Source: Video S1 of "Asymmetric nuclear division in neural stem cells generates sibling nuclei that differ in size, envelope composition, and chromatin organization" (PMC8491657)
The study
The authors film neural stem cells (neuroblasts) from third-instar Drosophila larvae, which divide asymmetrically, and ask how the nuclear compartment is handled during division. They use live markers, electron microscopy, RNAi and drugs.

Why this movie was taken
It is part of the basic description of division, with no RNAi or drug mentioned. A neuroblast expresses CD8::GFP, which labels plasma and nuclear membranes, and Cherry::Jupiter, which labels the spindle (microtubules). Three panels show the same field: left, CD8::GFP in white; middle, Cherry::Jupiter in white; right, merge with CD8::GFP green and Cherry::Jupiter red. Other labelled cells surround the neuroblast; whether this is an intact brain is not stated for this movie. The clock gives time relative to anaphase onset, from -1 min 40 s to 9 min 10 s; 53 frames, so about 12.5 s apart if evenly spaced. The small 'Time' colour bars are an overlay. Scale bar 5 µm.

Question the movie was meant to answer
What happens to the nuclear membranes, relative to the spindle and the cell outline, as a neuroblast divides?

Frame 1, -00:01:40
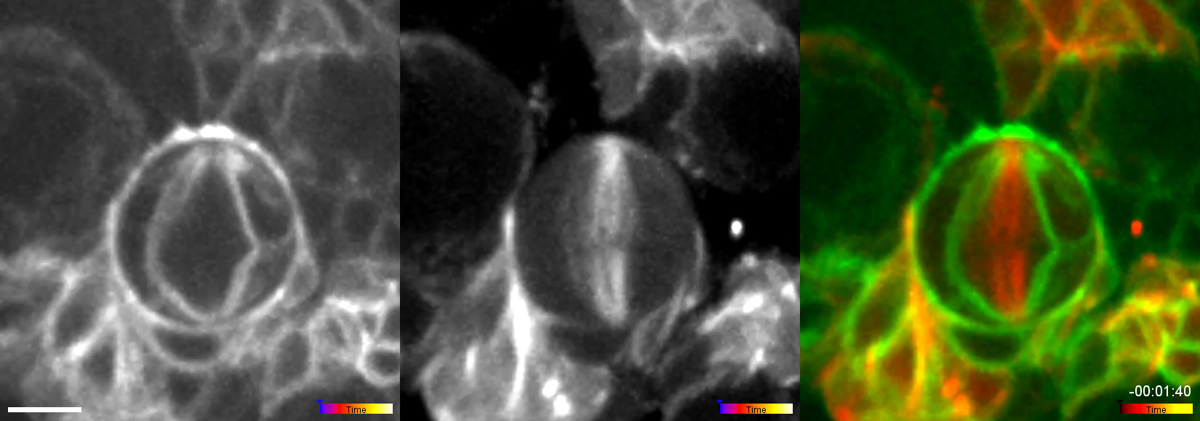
A larval neuroblast is a polarised stem cell that divides along its apical-basal axis, renewing itself apically and budding off a small ganglion mother cell basally. Here it is in metaphase, 100 s before anaphase onset: Cherry::Jupiter shows a compact bipolar spindle spanning the rounded cell, dimmer at its equator, where the unlabelled chromosomes probably sit.

The nuclear compartment has not dispersed. CD8::GFP, a transmembrane protein, outlines a spindle-shaped membrane shell that runs almost from pole to pole and encloses a space wider than the microtubule bundle. In other fly cells, mitosis is semi-closed: pores disassemble and the envelope opens near the centrosomes, while nuclear and ER membranes persist around the spindle. This shell probably has that origin, but light microscopy cannot show whether it is sealed. On one side it bends outward at mid-cell, where membrane strands link it to the cortex.

CD8::GFP is also concentrated at the plasma membrane over one spindle pole, probably apical, because small cells, likely earlier progeny, hug the opposite side. In other neuroblasts, fine actin-based membrane protrusions form on the apical cortex at metaphase (PMC10331462), so this cap may be extra, unspread membrane.

The movie will test whether this shell breaks down, or is remodelled and divided between two unequal daughters as the spindle elongates.

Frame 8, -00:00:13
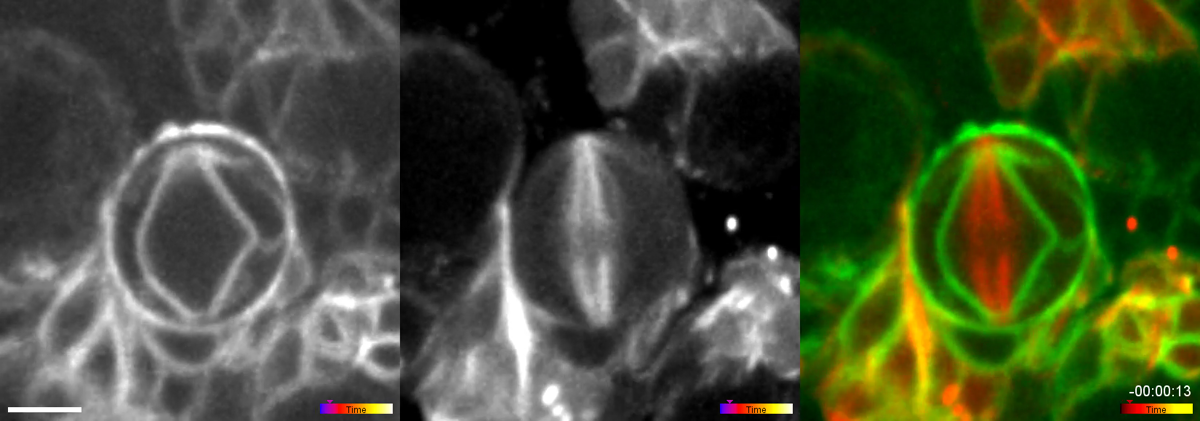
The neuroblast stays in metaphase, holding its spindle at a steady length of about 13 µm while it presumably waits for the last checkpoint signals to clear. The Cherry::Jupiter poles keep their distance and the cell stays round, so neither spindle elongation nor furrowing has begun.

The membrane shell also persists right up to anaphase onset. CD8::GFP now outlines both flanks crisply as a diamond, broadest at the equator and tapering to the poles. The flank that was blurred and curved has become straighter and angular, perhaps because the membrane is under tension, or simply because it now stands upright in the optical section. The strands on the other flank still tie it to the cortex.

At the spindle equator, the narrow Jupiter-poor band widens in the last frame, with fibre bundles ending farther apart. This may be the first sister-chromatid separation, but the chromosomes are unlabelled and a small tilt could look similar. The apical membrane enrichment remains in place.

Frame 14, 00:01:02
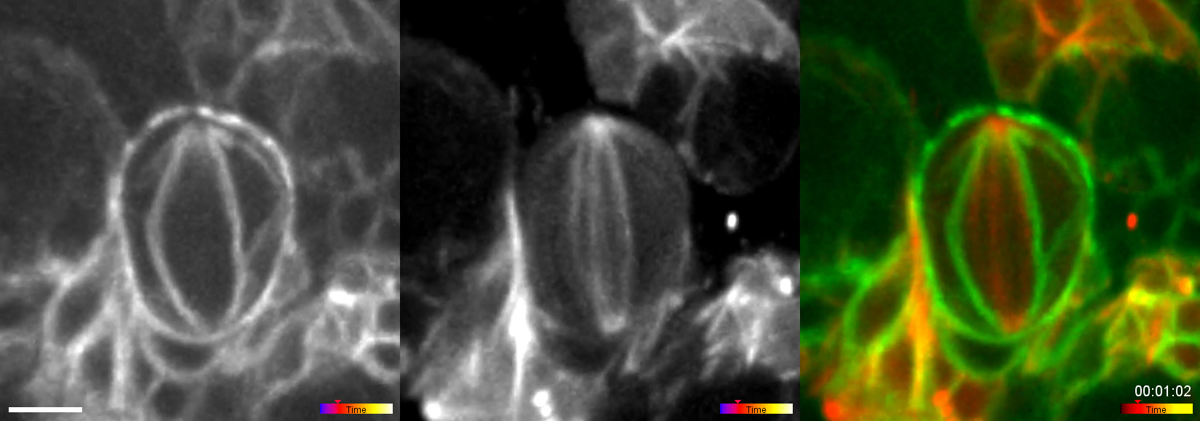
The neuroblast has entered anaphase, and its membrane shell is being stretched with the spindle rather than dismantled. In the first 25-40 s, the bright Cherry::Jupiter fibres that reached toward the equator shorten into caps at the two poles. This fits kinetochore fibres depolymerising as they pull sister chromatids poleward (anaphase A), and supports the earlier hint of separation. Thin, continuous bundles then span the middle, presumably interpolar microtubules, and the poles move apart, mostly after about 40 s. Sliding of these bundles probably drives that elongation (anaphase B).

The CD8::GFP shell follows: its angular diamond becomes a longer, narrower lens with smooth flanks, still enclosing the spindle with no visible break. Longer but slimmer suggests existing membrane is being reshaped, though one optical section cannot exclude added membrane. A strand still ties one flank to the cortex.

The cell body also lengthens along the spindle axis, without a clear furrow yet. Its apical membrane cap looks thinner and more beaded, perhaps as stored membrane unfolds.

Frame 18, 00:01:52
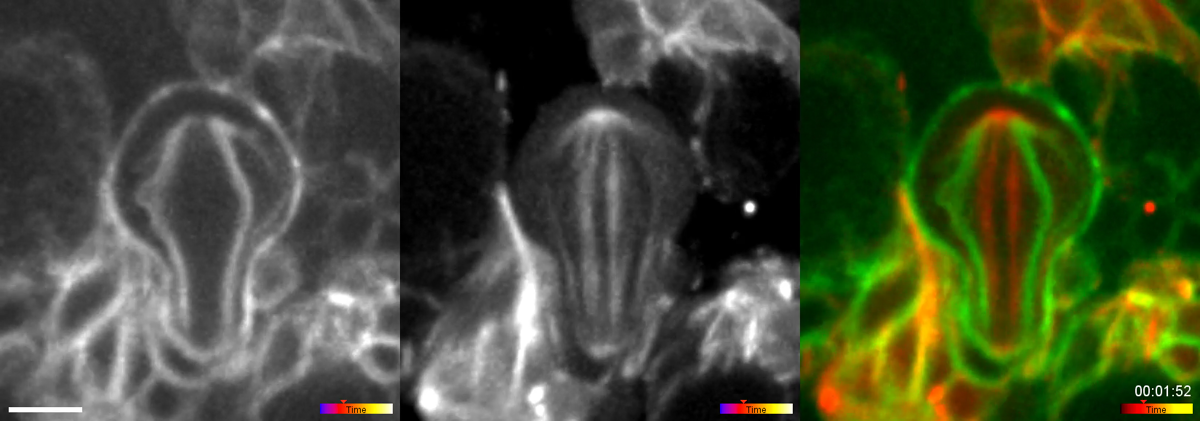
The neuroblast is now becoming physically asymmetric, and its membrane shell takes on the same unequal shape. From about 75 s the flanks curve inward basal to mid-cell, and by 112 s a rounded apical dome sits above a narrow basal column. The apical cortex swells away from its spindle pole, opening a gap. In other neuroblasts, myosin leaves the apical cortex first, letting pressure expand that side; that probably happens here. The apical CD8::GFP cap thins to a few bright spots, consistent with stored membrane being spread out.

The spindle keeps elongating, mainly by its basal pole moving outward. The CD8::GFP shell stretches into a bottle, wide apically and slim basally, running close to the plasma membrane through the neck. It has not been cut, and the strand to the cortex fades.

Cherry::Jupiter bundles remain continuous inside, while fainter microtubules lie between shell and cortex near the neck. These could help position the furrow, but no sharp cleavage ring is visible yet.

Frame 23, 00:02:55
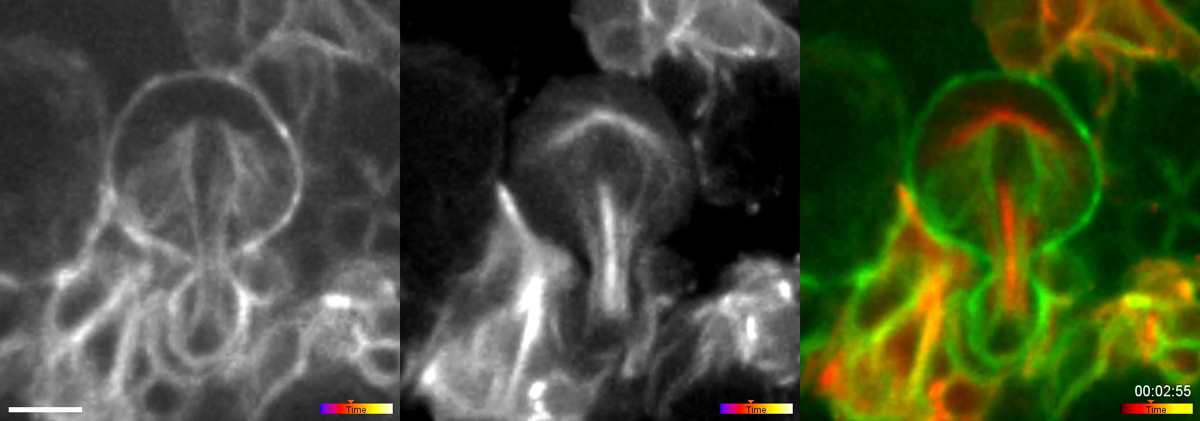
The neuroblast is now in telophase: its furrow cuts in about two-thirds of the way from the apical to the basal end, pinching a small ganglion mother cell off the large apical daughter. The neck narrows steadily to less than half its width and the basal end rounds into a bud, probably through a contracting actomyosin ring, which is not labelled.

Inside, separate Cherry::Jupiter bundles draw together by about 150 s into one bright rod through the neck, the central spindle. Fibres between rod and poles fade, leaving Jupiter-poor spaces at both ends, probably occupied by the chromatids. The apical pole signal spreads into a broad arc with faint microtubules curving toward the neck.

The membrane shell narrows with the furrow but is not visibly cut: CD8::GFP still lines the central spindle through the neck, linking both daughters. In the apical daughter, the clear space inside the shell shrinks to a slim pocket as its sharp flanks loosen into a diffuse fan reaching toward the cortex. This may be ER spreading along microtubules, with which ER partitioning correlates in other neuroblasts (PMC4554919), or sheets tilting in the optical section. In the bud, membrane surrounds a compact space, possibly the future nucleus; sealing cannot be judged.

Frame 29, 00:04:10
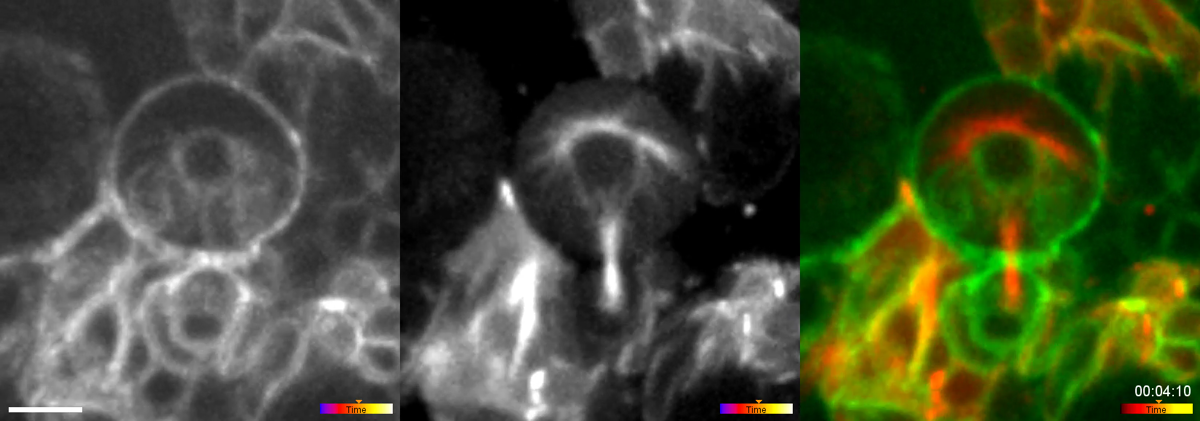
The neuroblast is now separating its nuclear compartment in two and rebuilding a nucleus in each daughter. Within about 25 s the furrow narrows to a thin bridge and squeezes the central spindle. Cherry::Jupiter bundles then compact into a shorter hourglass waisted at the furrow, probably the start of a midbody. Plasma membrane now nearly spans the neck, but abscission cannot be judged.

In the apical daughter, the long open-ended membrane pocket closes on its neck-facing side and gains a distinct thin roof apically, becoming a small round CD8::GFP outline between about 200 and 225 s. Its interior excludes Jupiter, and microtubules drape over it apically and run toward the midbody. Membrane probably wraps the chromatids, although sealing is not resolved. The bud's ring is smaller and looks rounded slightly earlier, by about 187 s, though blur in the narrow neck makes this order uncertain.

The apical nucleus takes up only part of the old shell. Much of the remaining membrane persists as a network between nucleus and furrow, making mere tilting less likely for the earlier fan. This network could supply later nuclear growth.

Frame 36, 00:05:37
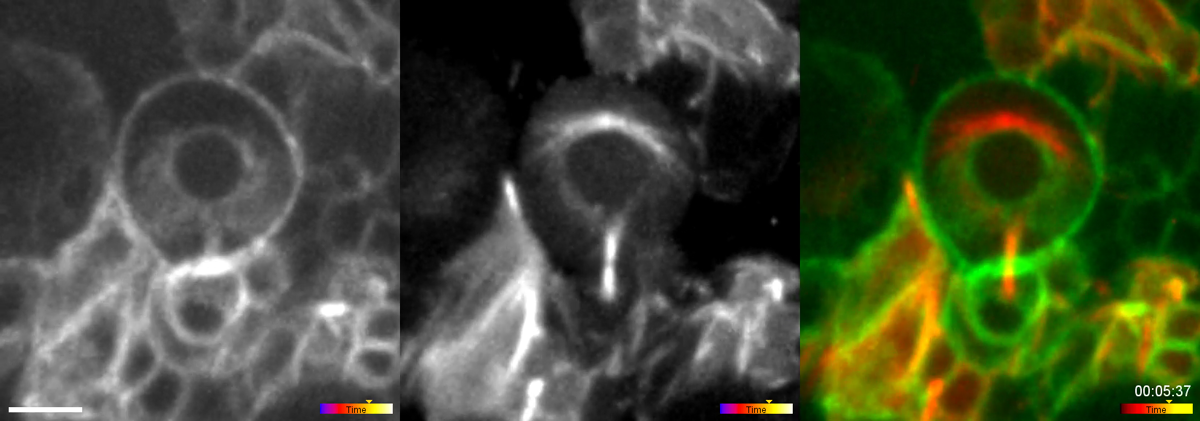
The daughters are now in late telophase, and the apical one is inflating its new nucleus. Its CD8::GFP-bounded, Jupiter-poor interior changes little at first, then from about 4:20 widens steadily from about 2.9 to 4.5 µm, a three- to fourfold gain in volume if roughly spherical. Resumed nuclear import and chromatin decondensation probably drive this; in another neuroblast of this study, a soluble nuclear reporter gathers in the nucleus again as it grows. Sustained swelling suggests a largely sealed envelope, though sealing is still not shown directly. The ganglion mother cell's nucleus becomes rounder but widens only from about 2.3 to 2.5 µm, so a modest size difference between the new nuclei becomes a strong one.

As the apical nucleus grows, the strands of leftover membrane between it and the furrow fade into a smoother haze. This fits the idea that the old shell supplies new envelope, but the membrane could also be dispersing into ER.

The central spindle thins, with a Jupiter-poor notch at its middle, where tightly packed midbody proteins often exclude markers. CD8::GFP brightens along the daughter interface, but microtubules still cross it, giving no evidence of abscission. The apical microtubule arc persists, capping the expanding nucleus.

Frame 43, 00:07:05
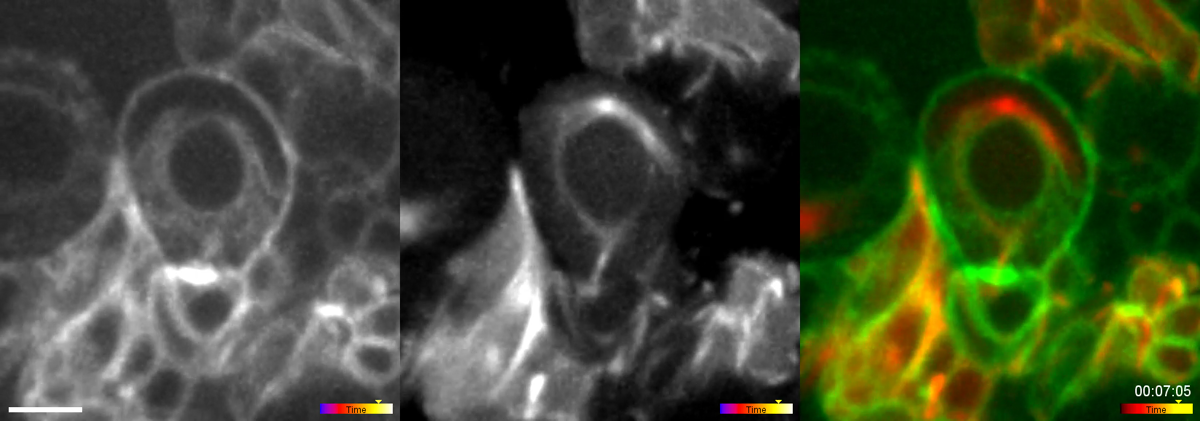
The daughters are now settling into interphase shape, with apical nuclear growth continuing. The neuroblast nucleus widens from about 4.5 to 5.4 µm, adding roughly 60% to its volume. That is a smaller proportion than in the previous interval, but the nucleus is bigger, so the volume gained per minute is nearly unchanged and neither import nor membrane supply shows a clear limit. CD8::GFP membrane still fills the cytoplasm on its basal side. The ganglion mother cell's nucleus enlarges slightly, stays far smaller and becomes wedge-shaped beneath the interface.

Cherry::Jupiter shows the central spindle being dismantled. Its segment on the ganglion mother cell side dims first, then the remnant thins, tilts and ends near the interface. Microtubules now form a fine basket along the neuroblast's nuclear flanks, converging on this remnant. The apical arc narrows toward a probable centrosomal focus and, after about 6:30, starts moving toward the apical cortex, cutting the gap between them from about 3 to 2.4 µm.

The neuroblast loses its roundness, tapering toward a flatter, bright daughter interface, probably as mitotic cortical tension relaxes. Abscission remains unresolved.

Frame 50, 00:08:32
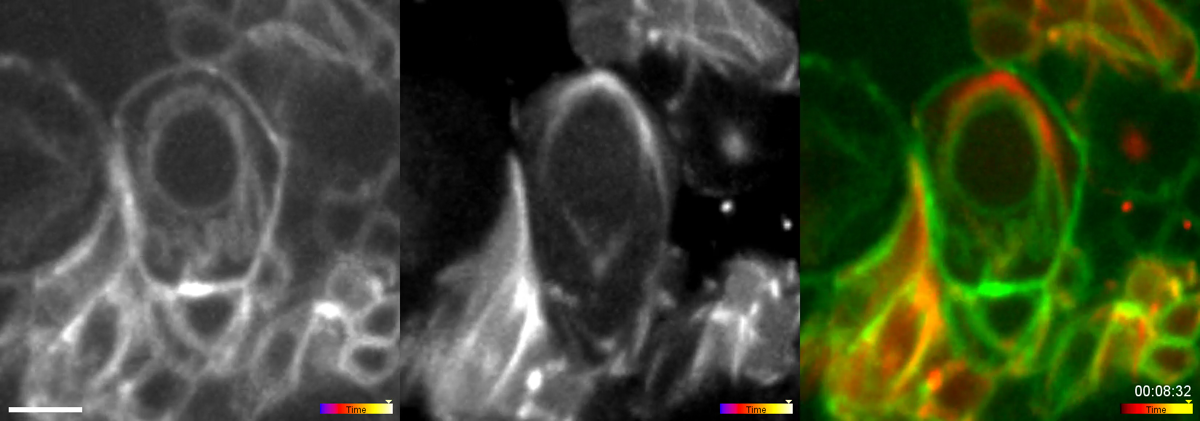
The neuroblast is completing its return to interphase: its nucleus still swells, its apical microtubules reach the cortex, and the last spindle microtubules disappear. The nucleus grows from about 5.4 to 6 µm in mean diameter and lengthens along the apical-basal axis, becoming oval, at much the same volume gain per minute as before. Microtubule spots appearing and fading in neighbouring cells suggest a focal shift that could affect this estimate.

The apical arc travels outward until it lies less than 1 µm beneath the apical plasma membrane, having started 2.4 µm away, and spreads down both flanks as a hood. The arc moves much farther than the cortex, so this is not just tissue drift. It is probably the interphase array of an apical centrosome; in other neuroblasts one centrosome is anchored near a specific cortical region during interphase (PMC1971134).

CD8::GFP now forms a thick membrane layer around the nucleus, extending into the formerly membrane-poor apical crescent. Basally, membrane persists as a coarse network, probably ER, so not all the old shell has become envelope.

The central spindle remnant fades, leaving faint Cherry::Jupiter fibres that meet in a V short of the interface. With no bundle visibly crossing, the microtubule bridge has probably gone, but abscission remains unproven. The daughter interface broadens and flattens, and the ganglion mother cell's nucleus stays small.

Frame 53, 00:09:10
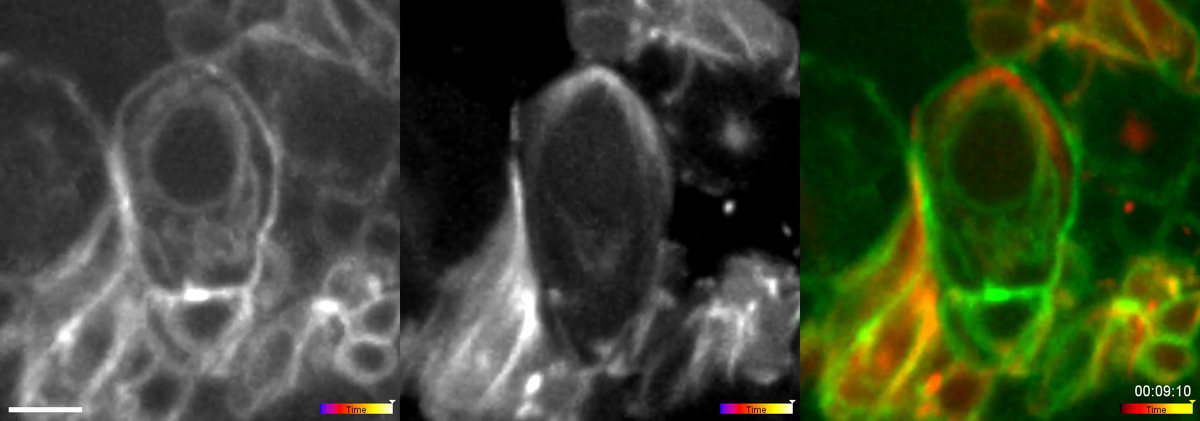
The neuroblast has essentially reached an interphase layout, and little changes in these last 38 s. Its nucleus stays oval and about 6 µm across, with no growth beyond frame-to-frame variation; this is too short to show that swelling has stopped. The ganglion mother cell's nucleus remains much smaller.

The microtubules are still remodelling. The V of Cherry::Jupiter fibres basal to the nucleus fades, probably as the last spindle-derived microtubules depolymerise. The apical hood softens but still drapes over the nucleus, outside its thick CD8::GFP layer. Leftover membrane persists as a basal network, and CD8::GFP stays concentrated mid-interface, perhaps marking the old midbody site; abscission remains unresolved.

Across the division, a membrane shell visibly persisted around the spindle, stretched and narrowed with it, and was partitioned as two nuclei of unequal size formed. The neuroblast's larger nucleus may reflect its larger share of membrane and cytoplasm, but this movie cannot separate those causes or show whether the shell was ever sealed.

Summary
A larval neuroblast divides asymmetrically while keeping a membrane compartment around its spindle. In metaphase (-1:40 to about 0:00), a CD8::GFP shell encloses the Cherry::Jupiter spindle almost pole to pole. In early anaphase, polar fibres shorten, consistent with chromatids moving poleward. The spindle then elongates, from about 13 to 17 µm by 1:52, and the shell becomes a longer, slimmer lens (1:02).

By 1:52 the apical side has swollen and the shell is bottle-shaped. By 2:55 the furrow, probably driven by unlabelled actomyosin, lies two-thirds of the way to the basal end and has narrowed shell and central spindle together. Between about 3:07 and 3:45, a small round nuclear outline forms in each daughter, leaving surplus membrane between the neuroblast nucleus and the furrow.

The neuroblast nucleus then widens from about 2.9 µm (4:10) to 6 µm (8:32), at a roughly steady volume gain and probably through resumed import, while the ganglion mother cell's only goes from about 2.3 to 2.9 µm. The central spindle is dismantled from about 5:40 to 8:30. The apical microtubule arc over the neuroblast nucleus moves about 2.4 µm closer to the apical cortex between about 6:30 and 8:45, and persists there as a hood. Abscission is not resolved.

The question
The nuclear membranes do not visibly disperse. They surround the spindle in metaphase (-1:40), lengthen with it in anaphase (1:02), follow the cell's asymmetric outline and narrow through the furrow (1:52 to 2:55). They are then partitioned as two unequal nuclei form (4:10), the larger one growing further (7:05, 8:32).

The movie answers clearly for overall shape and persistence, but only partly for mechanism. CD8::GFP also labels plasma membrane and probably ER, so within this movie the shell's identity as nuclear envelope rests on its continuity with the nuclei. Another movie of the study supports it: B-type lamin outlines a similar diamond at anaphase onset. In a further one, a soluble nuclear reporter spreads through the whole dividing cell, so the shell is probably not a tight barrier. One optical section cannot show holes, sealing, membrane layers or when the daughter compartments separate. Prophase was not filmed.

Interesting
1. The neuroblast nucleus grows while a membrane network persists beside it. The old shell may supply new envelope and help set nuclear size asymmetry. Growth is clear; the source is a guess. Photoconverting shell membrane in anaphase would trace it, and blocking import would separate supply from inflation.

2. The thick apical CD8::GFP cap thins into spots as the cell elongates and its apical side expands (-1:40 to 1:52). It may be a plasma-membrane reserve; in other neuroblasts, apical protrusions disappear as the apical side expands (PMC10331462). The thinning is clear, the spreading of stored membrane moderately likely; fast 3D imaging, electron microscopy and blocking of exocytosis would test it.

3. The reforming neuroblast nucleus sits beneath a microtubule arc in a CD8::GFP-poor apical crescent, with most internal membrane basal (4:10). Later the arc moves to the apical cortex, and membrane enters the crescent (7:05, 8:32). Microtubules or an apical centrosome may position nucleus and membrane. The arrangement and movement are clear, causation uncertain; centrosome ablation or acute microtubule depolymerisation after nuclear closure should tell, with an ER marker to identify the membrane.

